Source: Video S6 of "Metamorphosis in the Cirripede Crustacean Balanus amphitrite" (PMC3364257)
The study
The authors follow individual laboratory-reared barnacles (Balanus amphitrite) by video microscopy, from the settled cyprid larva to the juvenile barnacle, and divide this metamorphosis into six descriptive phases.

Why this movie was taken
It covers the last two phases, phase 5 ("early juvenile") and phase 6 ("juvenile"), in dorsal view. The animals are untreated, in a Petri dish of 0.45 µm filtered seawater at room temperature, filmed with a digital camera on an inverted light microscope. There is no stain or fluorescent marker; dark and light areas only reflect how much light passes through. The thoracopods are the paired thoracic limbs, also called cirri in the barnacle; the mantle aperture is the opening of the cavity that holds them. The file is an edited sequence that opens with a title card ("VIDEO 6 Phase 5 and 6"), and more than one animal can be in view. Frame interval, playback speed and scale are not stated; no clock or scale bar is visible in the two frames checked. Where the film passes from one phase to the other is not known.

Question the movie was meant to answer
What do the body and thoracopods look like, and what do they do, in each of these two phases?

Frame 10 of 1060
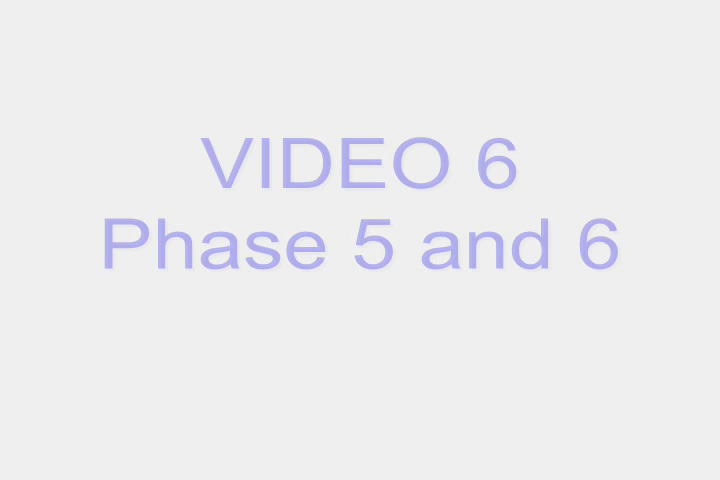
The barnacle *Balanus amphitrite* reaches these phases after its cyprid larva has glued itself down by its antennules and begun rebuilding a swimming body into a sessile one. From other work on barnacles, the cyprid sheds its bivalved carapace, its compound eyes are lost, and the body turns so that the thoracopods point up and away from the substrate. The mantle, the epidermal fold around the body, then secretes the shell plates around its margin and the opercular plates that guard the mantle aperture. Inside, the six pairs of thoracopods change their job: the larva's swimming legs become cirri, long, jointed and bristled, which muscles and blood pressure extend through the aperture to sweep food and renew the water in the mantle cavity.

The movie asks how far body and limbs have gone along that path in the early juvenile (phase 5) and the juvenile (phase 6): whether the cirri move inside the cavity, reach out of it, or beat in an organised rhythm. With no stain, plates, gut contents and tissue will differ only in how much light they pass.

No animal is visible yet; this frame is only the title card naming the two phases, so the state of the body and limbs cannot be judged.

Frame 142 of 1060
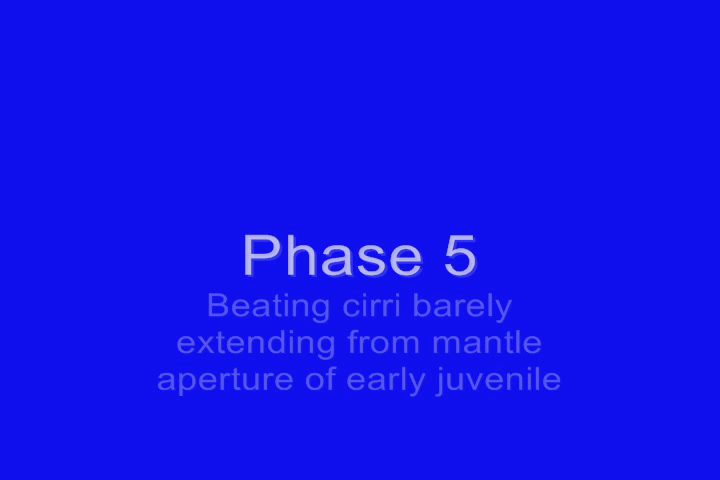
The early juvenile, by the authors' own caption for phase 5, already beats its cirri but barely pushes them out of the mantle aperture; no animal has appeared yet, so this is their claim to test, not something the movie has shown. If it holds, the nerve and muscle circuits that drive the beat work before the limbs gain their full reach. What limits the reach is a guess at this stage: the cirri may still be short, the body may not yet generate enough blood pressure to unroll them, or the aperture and its opercular plates may not yet open widely. Small beats inside the cavity could still exchange water for respiration, while capturing food would probably need the cirral fan to open outside. The footage to come should be judged on whether the limbs move rhythmically and how far their tips clear the aperture.

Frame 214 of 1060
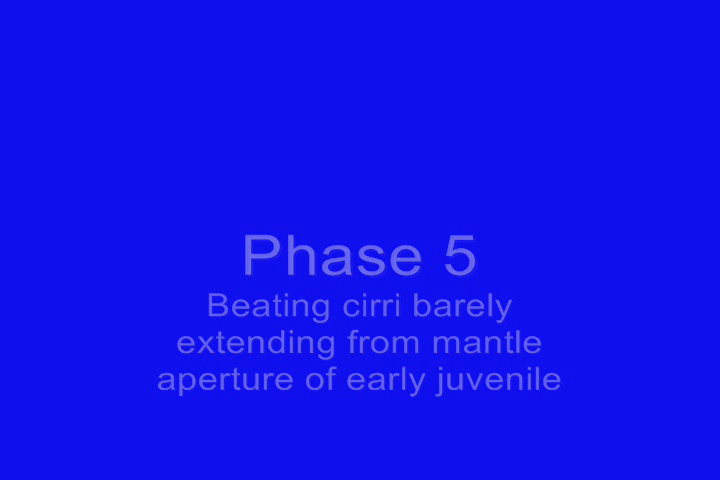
The early juvenile has still not come into view: only the phase 5 caption is shown and now fades, so this interval adds nothing about the barnacle's body, its cirri or the mantle aperture. The claim that the cirri beat but barely clear the aperture remains the authors' description, neither supported nor weakened, and none of the possible limits on reach (limb length, blood pressure or opening of the opercular plates) can yet be told apart. Nor does the time spent on the caption count as developmental time, because the sequence is edited and no animal is being followed through it.

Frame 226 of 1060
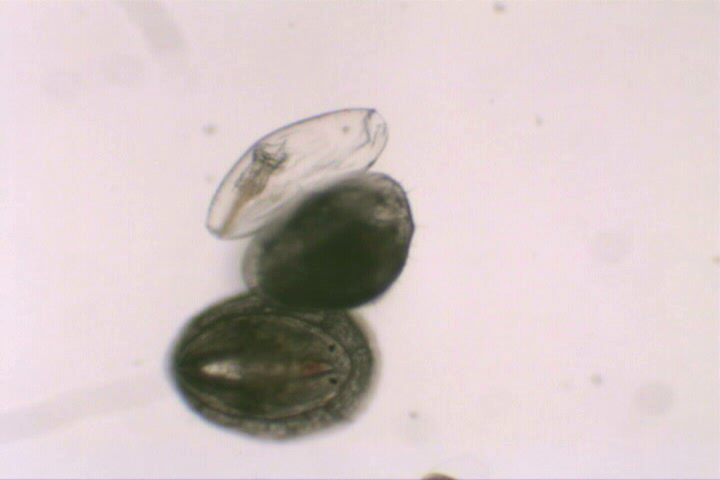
The early juvenile has already replaced the larval body plan with that of a small sessile barnacle. In the animal seen from above, a thick outer rim, probably mantle tissue beginning to form the wall plates, surrounds an inner oval that is probably the future opercular region, split along its midline. The bright part of this split is probably the mantle aperture, or thin tissue over it, passing light. Two small dark spots flank one end of the midline; they are probably the lateral ocelli, which in other barnacles derive from the larval nauplius eye and sit toward the rostral end, though remnants of the compound eyes cannot be excluded.

The dense neighbour, apparently tilted and fringed with fine bristles, hides its aperture. The clear, empty valve beside it looks like a shed cyprid carapace still holding crumpled cuticle, evidence of a moult, though which animal left it is uncertain. No cirrus clears the visible aperture, and this first view cannot yet show a beat.

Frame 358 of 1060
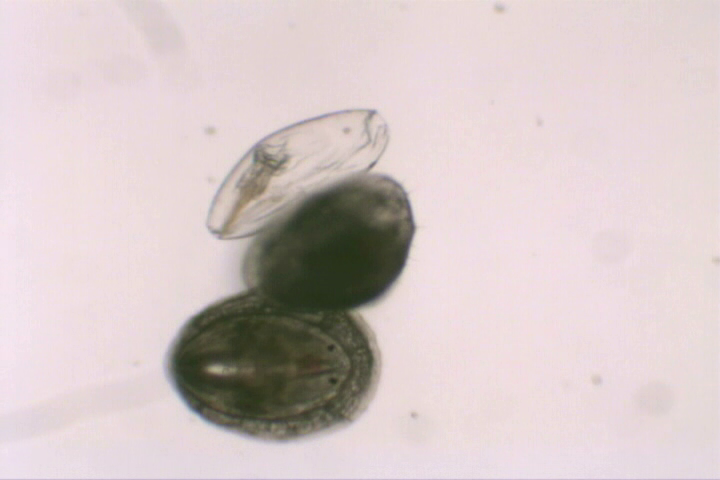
The early juvenile already drives a regular internal beat while its limbs stay inside. The light in the midline slit alternates about nine times, roughly once every ten movie frames, until about frame 318: as the end near the ocelli clears, the opposite end shrinks, and then the reverse. Lips that simply opened and closed would brighten both ends together, so the body or folded cirri probably swing back and forth beneath a slit that stays parted. This fits the caption's beating cirri, although single limbs are not resolved. Playback speed is unknown, so no rate in seconds follows.

The beat then pauses with the end near the ocelli held clear, and by the end the slit has narrowed to a short bright gap at the opposite end. The aperture therefore seems movable too, probably through an early form of the adductor muscle that closes the opercular plates of adults.

The tilted neighbour is active as well. A lighter strip across it, perhaps its own aperture seen obliquely, flickers about every ten frames and keeps going while the lower animal pauses, so the two beats are independent.

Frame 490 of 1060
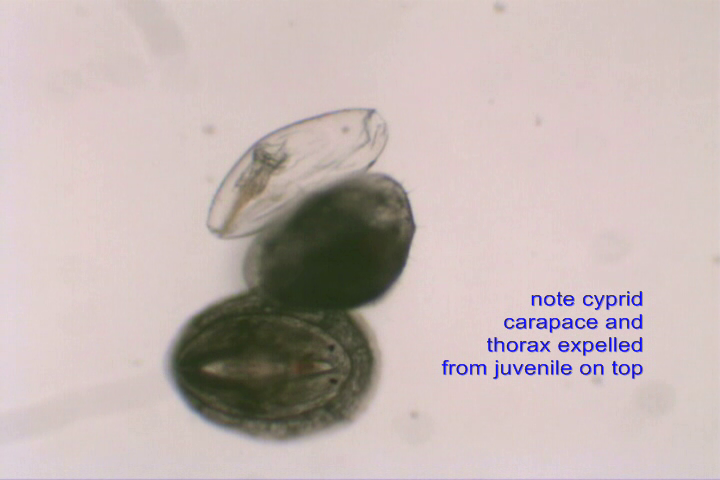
The early juvenile leaves its pause and takes up the internal beat again. The slit first opens slowly, clearest near the ocelli, then wide at the opposite end by about frame 389. Regular alternation follows, about nine or ten cycles at roughly eleven movie frames each. Each time the end near the ocelli fills, the reddish material stretches toward the ocelli while the bright gap at the far end lengthens, so body, mouthparts or folded cirri probably slide as one unit beneath the lips. The return of nearly the same cycle after a pause suggests a working central rhythm that can be stopped and restarted. It could exchange water in the cavity, though no flow is visible, and no cirrus is seen to emerge. The tilted neighbour keeps its own rhythm of similar length without staying in step.

The authors' new caption settles the open question of the shed case: the upper juvenile cast off this cyprid carapace and thorax. The crumpled material is therefore probably the empty cuticle of the larval thorax and swimming limbs, with the living thorax and new cirri retained inside the animal.

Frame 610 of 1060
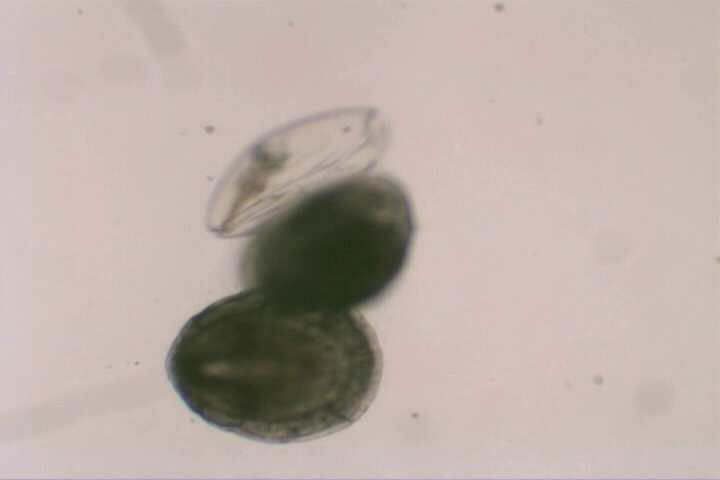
The early juvenile stops its beat as it shuts the mantle aperture almost completely, then reopens it. The bright slit disappears along nearly its whole length from about frame 500 to 520 and returns as a thin line. The ocelli stay sharp throughout, so a change of focus does not explain the closure; the lips probably meet, most likely pulled by an early adductor muscle. As the slit reopens, the alternation at the end away from the ocelli resumes at about ten movie frames per cycle, but much weaker than before, probably because the gap is narrower. This is the second pause that coincides with a narrowed slit, as if closing the aperture and beating exclude each other. No cirrus is seen to emerge.

The focus finally drops toward the dish, which blurs the ocelli and slit, so these lie well above the base. The lower edge that sharpens is a thin, translucent, slightly angular margin, probably the mantle's basal rim with its cuticle. In barnacles generally, this margin is where the shell wall and base grow outward. The upper juvenile's flicker continues through the start of its neighbour's closure, then fades after about frame 530.

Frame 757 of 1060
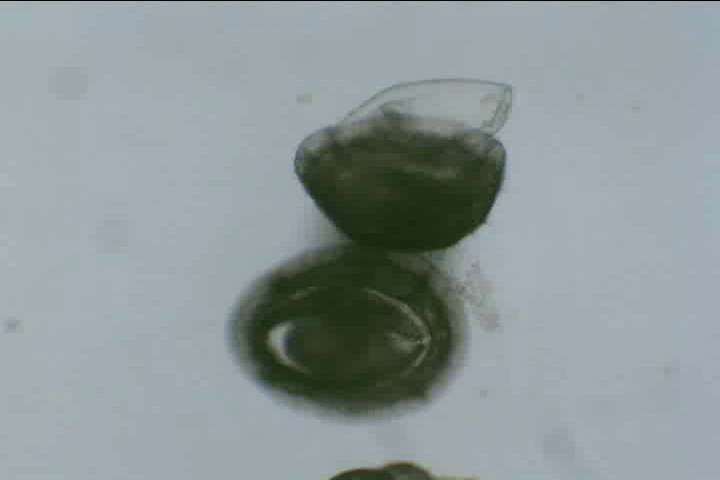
The barnacle has reached the juvenile stage of phase 6. The authors' title card dates this view to 20 hours later and says that long, annulated cirri now extend as a feeding basket, a claim the footage can test. The same arrangement of two animals and a shed carapace fits the same pair, as the card implies.

In the lower animal, narrow translucent arcs now outline the inner oval, probably the flexible seam between the opercular lid and the surrounding wall. The arcs are sharp while the outer rim is blurred, so the lid sits above the base. The upper animal, seen nearly side-on, is a truncated cone, with its broad, clear-edged side probably the base. Both views fit a wall that has taken shape around the body. In other animals of this species, wall plates are firm enough one day after metamorphosis to keep their shape on drying, while the operculum still collapses [PMC7540746]. The greater opacity here could reflect such thickening, though lighting differs too.

The bright crescent at the end opposite the former ocelli may be a gap beside the lid or part of the open aperture. No cirrus is clearly extended in this first view.

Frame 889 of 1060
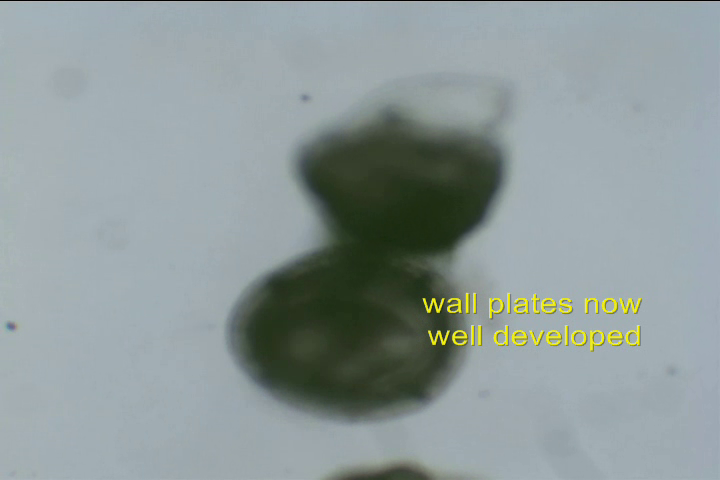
The juvenile now beats its cirri well clear of the mantle aperture, the reach that phase 5 lacked. The lower animal's fan spreads beyond the wall eight times, 12 to 22 movie frames apart and about 16 on average, so the beat is repeated and roughly regular; its rate in seconds stays unknown. A short, bunched tuft usually appears first and unrolls into the full fan, which is then gone within a few frames. In other barnacles, blood pressure helps unroll the cirri and muscles curl them back; that probably happens here. At best focus, about eight long, beaded branches join in pairs, as expected of annulated, two-branched cirri.

The bright crescent opens just after the fan leaves, at the end where it emerged, and fills before the next tuft, so it is probably open aperture. Just then a soft shadow appears beside the shell's flank, so the cirri probably do not go straight in but swing up and over the aperture first, out of focus.

The focus drops to a translucent, finely ridged basal rim, probably where wall and base are growing. The caption calls the wall plates well developed; individual plates are not clearly resolved. The upper animal extends no visible cirri, but a light band inside it pulses about every 13 frames, out of step with its neighbour.

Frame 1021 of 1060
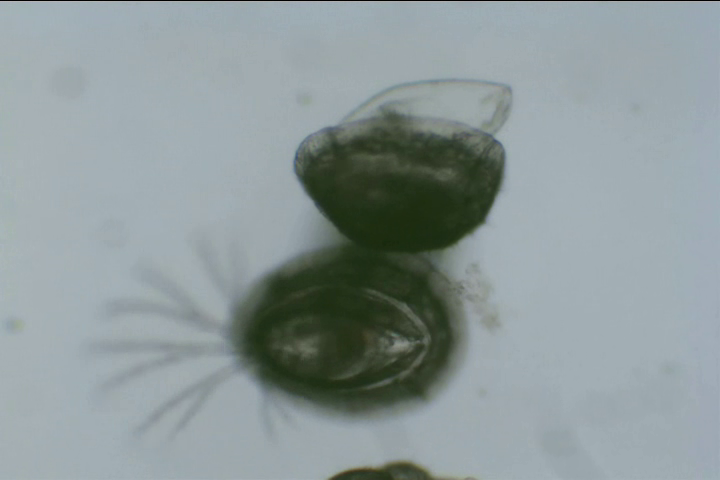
The juvenile keeps up its cirral beat: its fan spreads nine more times, 12 to 20 movie frames apart. The cirri return to nearly the same spread each time, which suggests a stereotyped motor pattern, although the timing varies from stroke to stroke. The fan reaches about two thirds of a shell length past the wall.

The crescent of open aperture does not persist; it opens after a fan has gone and fills before the next tuft emerges. While it is open, the dark body lies toward the rostral end, hiding the lighter patches seen when the fan is out, so the thorax probably shifts along with the limbs. A blurred shadow past the shell's flank comes with this moment, again as if the cirri had swung up over the aperture before curling in. A stroke of this shape could sweep a catch toward the mouth.

The fan opens beyond the end opposite where the reddish tissue lies, probably the carinal end, as in other barnacles. Such strokes could gather food and renew water, but no capture or flow is visible. The upper animal still shows no cirri, and its inner band no longer pulses regularly, though refocusing interferes.

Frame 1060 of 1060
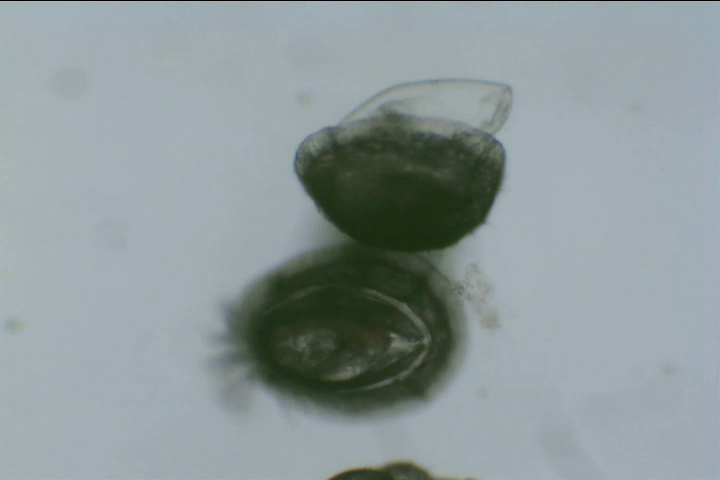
The juvenile keeps casting its cirri to the end of the film: the fan of the last view disappears, spreads fully twice more, disappears again, and is last caught partway. There the cirri are short, bunched and smeared at the wall. They follow an interval with no limbs in view, and earlier strokes began with the same tuft, so the next stroke is probably just unrolling.

The order within each cycle is the same three times. Once the fan has gone, the aperture gapes at the carinal end with the dark body toward the rostral end; the gap then fills with no limbs in view; then the tuft appears. The thorax probably swings rostrally as the cirri sweep over the aperture, and back as they curl in for the next stroke. Partial closing of the opercular plates could also help fill the gap.

Across the two phases, the movie shows a rhythmic internal beat with no visible limb reach giving way to repeated full extension. Limb growth, stronger hydraulics or a wider opening could each explain that gain, and the authors' card stressing long cirri favours limb growth; feeding itself remains unseen.

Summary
After casting off the cyprid carapace, the barnacle lives inside a mantle-lined wall and works its thoracopods through an aperture that can close. In other barnacles, adductor muscle shuts the opercular plates, blood pressure helps extend the cirri and muscles curl them back; the same probably holds here.

In the early juvenile (frames 226 to about 610), something inside the lower animal swung back and forth about every 10 to 11 movie frames, clearing one end of the slit as it filled the other. This beat stopped twice: once as the slit narrowed (about 318–385) and once as it shut almost completely (about 500–520). No cirrus was seen to emerge.

The authors' card then places phase 6 at 20 hours later, with a denser wall and a distinct lid; their caption calls the wall plates well developed. Between 757 and 1060 the lower juvenile spread a fan of paired, slender branches 19 times, about 16 frames apart, while its body probably swung with each stroke. The upper animal extended no visible cirri but flickered inside at its own pace in phase 5 and early in phase 6. Feeding and water flow were never visible.

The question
The movie answers most of it. In phase 5 (226–610), the body has a thick rim, an inner oval with a movable slit and two dark eye spots, and a regular internal beat supports the caption's beating cirri, though single limbs are not resolved. The authors' side view in another video is captioned as showing cirri protruding slightly; so short a reach, pointing at the viewer, could be missed from above. In phase 6 (757–1060), wall and lid are distinct, and each cycle runs from tuft to full fan to a probable sweep over the aperture, with a reach of about two thirds of a shell length. Playback speed is unknown, so rates in seconds, and whether the beat slowed between phases, remain open. So do individual plates, limb structure in phase 5 and the moment of transition within the 20 hours. One animal supplies the extension evidence.

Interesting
1. The early juvenile beats before any cirrus visibly emerges, and stops when its aperture narrows. This could ventilate the mantle cavity or exercise the circuit before feeding. The rhythm is fairly certain, its function a guess. Tracer particles and high-speed video could show flow; measuring cirral length, body pressure and aperture width through the transition could show what limits reach.

2. The juvenile's fan seems to swing up over its own aperture before curling in: as it leaves, the carinal end gapes, the dark body lies rostrally and a soft shadow appears beside the shell (for example 995, 1007 and 1023). The thorax may help drive the stroke. I am moderately sure; moving opercular plates could explain part of the gap. Side-view high-speed filming, tracking thorax, limbs and plates separately, would tell them apart.

3. The ocelli, probably these two dark spots, are plain at 226 and 490, but no such pair is evident in phase 6 even when the lid is sharp (765, 993). Thickening plates may hide them, or they may move deeper; lighting also differs. Confidence is low. Focus series and sections at successive ages, with shadow-response tests, could decide.

